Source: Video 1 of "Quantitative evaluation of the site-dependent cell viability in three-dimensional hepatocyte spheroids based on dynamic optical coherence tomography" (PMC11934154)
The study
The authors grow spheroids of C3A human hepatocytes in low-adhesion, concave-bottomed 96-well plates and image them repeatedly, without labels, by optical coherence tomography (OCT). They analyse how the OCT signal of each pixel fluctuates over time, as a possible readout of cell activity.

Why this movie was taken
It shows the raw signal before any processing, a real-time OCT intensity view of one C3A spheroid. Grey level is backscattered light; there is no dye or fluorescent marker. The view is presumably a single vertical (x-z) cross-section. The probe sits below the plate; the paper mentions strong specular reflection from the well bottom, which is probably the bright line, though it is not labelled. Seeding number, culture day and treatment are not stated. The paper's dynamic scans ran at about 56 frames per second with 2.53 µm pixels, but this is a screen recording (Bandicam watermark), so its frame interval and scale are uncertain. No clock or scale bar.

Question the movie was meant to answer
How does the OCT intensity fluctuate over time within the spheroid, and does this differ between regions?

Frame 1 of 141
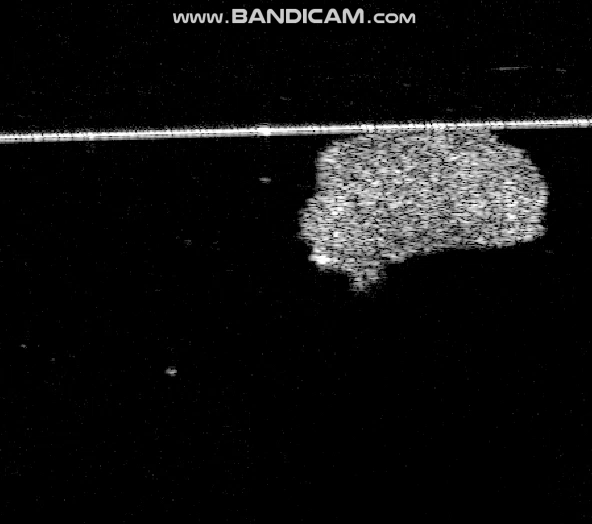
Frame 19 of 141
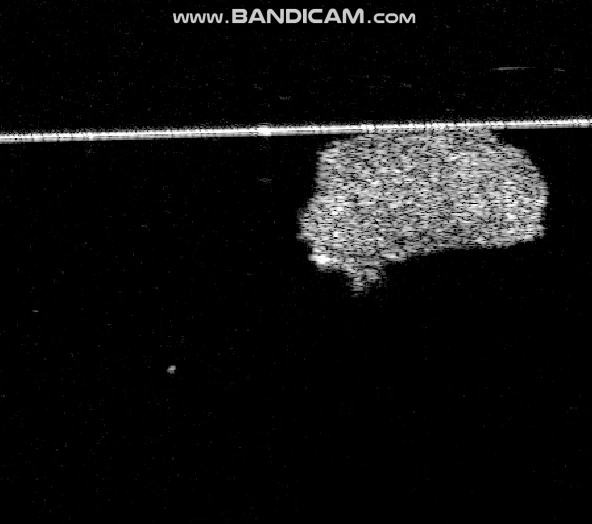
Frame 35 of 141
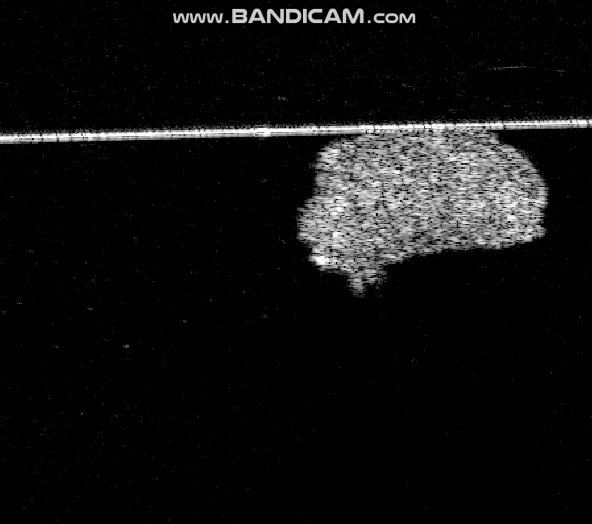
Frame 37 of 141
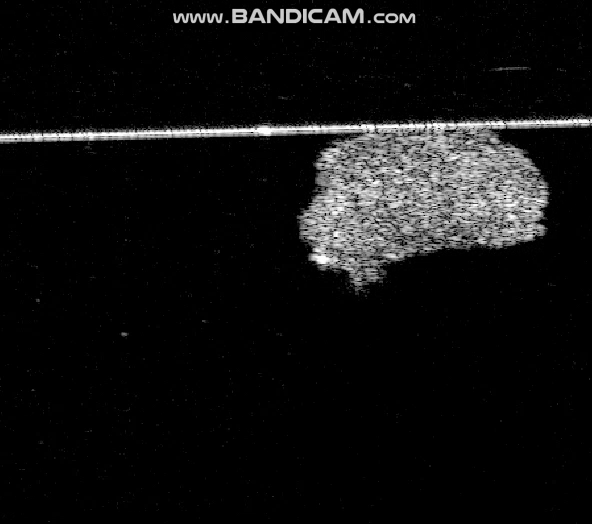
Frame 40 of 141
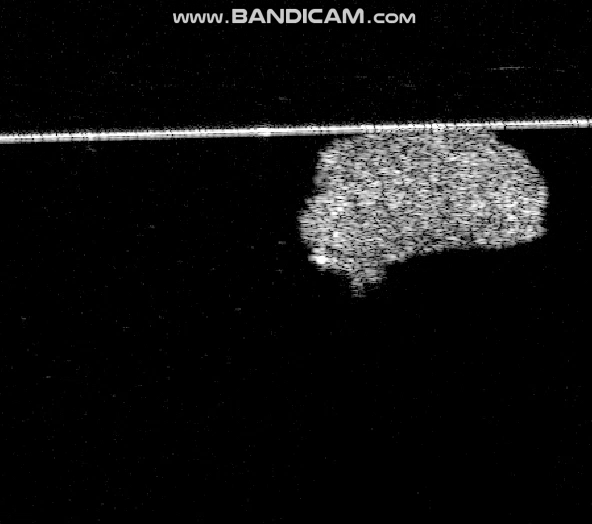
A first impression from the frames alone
The rim carries a slow directional change that follows the height of a drifting particle. Measured earlier from the frames: among images with matching floor position, those with the particle at similar heights agree at 0.87 in the rim and 0.92 in the core. When its heights differ most, the rim falls to 0.74 and the core only to 0.88. Inference: the particle acts as an accidental clock inside a shuffled recording, and the rim accumulates change along it instead of flickering around a fixed state. That would fit progressive rearrangement of organelles or cell edges in outer cells. Slow creep of the aggregate on the floor could do the same. The two signals are independent objects, so their agreement supports a real time order, though not its direction.

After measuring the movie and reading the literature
Spheroid rim changes slowly; recording was scrubbed back-and-forth
In this one recording, putting the images back into a single order shows the outer cells of a liver spheroid changing slowly while specks in the medium drift steadily, which is the slow outer-cell activity the paper already maps; whether the change has a direction or is random could not be settled.

Two tests the strong claim needs could not be run: there are no acquisition time stamps, and no raw recording of a fixed spheroid. A third, directed against random change, ran and was indecisive. Everything here rests on one spheroid in one movie.

Within that limit the observation stands. Among matched, registered images, rim similarity falls from 0.895 to 0.755 as the particle's height differs more, and core similarity from 0.942 to 0.901. Ordering the 81 distinct images from rim texture alone makes particle height almost monotonic in the 33 images that show it (rho 0.98). Either half of the rim alone does the same (0.97). All 15 other tracked specks slope the same way; shuffled orders yield few tracks, of mixed sign. A core-derived order largely agrees (0.90-0.98), with 12 of 13 tracks in one direction. The change is thus not confined to the rim; the rim carries more of it. One early mask that included the edge showed no contrast.

The file is not shuffled. Its rebuilt position rises and falls in smooth runs, 83% same-sign steps against 33% by chance. I infer that someone scrolled back and forth through one saved series.

What changes? Creep of the aggregate is unlikely: rim blocks shift by hundredths of a pixel, apart from a few at the lower edge with opposed readings, and area does not trend. In-plane drift does not follow the order, and section drift should change the core equally, which it does not. Out-of-plane position cannot be measured. What remains is change within the outer layer. Successive changes are mostly unaligned, including in held-out halves of the rim, as a slow random process would give. But one core-based order gave 0.19, finer segments were unstable, and only a large injected drift was clearly seen. 'Accumulates over the stack' is supported; 'directional' is not shown. Time's arrow is open as well.

The biology is in the paper. It cites this video for low-frequency, high-magnitude outer activity, and Fig. 2 maps a slow rim in what looks like this spheroid. The supplement's viable peak sits at the lowest resolvable frequency and moves when the record shortens. Figures 3-6 add processed maps of other spheroids. Second-scale peripheral decorrelation is also known in other spheroids. What is new is a caution: file order in this video is not time order.

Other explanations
Directed, progressive rearrangement (reader's preferred reading): about 12%. For: loss of correlation spans nearly the whole order; some cosines are positive (0.19, 0.24, 0.28 with the core order). Against: most cosines are near zero.

Creep or rolling on the floor: about 4% as main cause. Against: end-to-end displacement of 35 rim blocks has median -0.01 px vertical and -0.03 px lateral, typical size 0.04 and 0.08 px; a 0.5 px control shift is recovered as 0.47; projected area does not trend (rho 0.05). For: a few lower-edge blocks read about 0.4 px lateral, in opposite directions, so very local motion is not excluded.

Whole-section or out-of-plane drift: about 6%. For: core changes in the same order, and a speck near the floor fades along it. Against: it should change core as much as rim, but the core keeps 0.83-0.87 where the rim falls to 0.63; in-plane shift and floor position correlate with rank at only 0.09-0.17 in size. Out-of-plane position itself cannot be measured here.

Floor vibration: accounts for 17-23% of rim and about 40% of core pixel variance, the fast part, not the order.

Compression, splicing or chance ordering: about 3%. Repeats are real, but shuffled orders do not produce the shared tracks.

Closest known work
Nearest: PMC11934154, the source (opened): slow, large outer-layer fluctuation, drawn from this video.
Nearest elsewhere: PMC10505213 (opened, passages): MCF-7 and HT-29 spheroids have high late correlation decay speed at the periphery, low in the centre, attributed to second-scale activity of viable cells. Same contrast and time scale; different cells and method.
PMC8606131 (opened, passages): the same in MCF-7 over 6.55 s.
PMC11223688 (opened, passages): mammary spheroids decorrelate over tens of seconds, stable at about 30 s, fixed ones hardly at all; so a window of several seconds would look progressive.
PMC10858208 (abstract only): same metrics with drugs.
Left as new: only the reconstruction of one order for this file, agreed by rim, core and specks, and the finding that file order is not time order.

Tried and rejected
Edge-inclusive mask: hid the contrast. Core order without jitter regression: unreliable. Block displacement for creep: no coherent motion. Eight-segment cosines: unstable, dropped. Sedimentation as an arrow of time: speck speed per rank rises with height above the floor (rho 0.71, 16 tracks), which fits flow of the medium at least as well, so direction is left open. Rim mean brightness trends weakly with rank (rho 0.41, SD 0.8 grey levels), core does not; too small to explain the decorrelation. Map not compared numerically with Fig. 2, because the figure files were not found in the sandbox. Searches found no directed-versus-random test in dynamic OCT of spheroids.

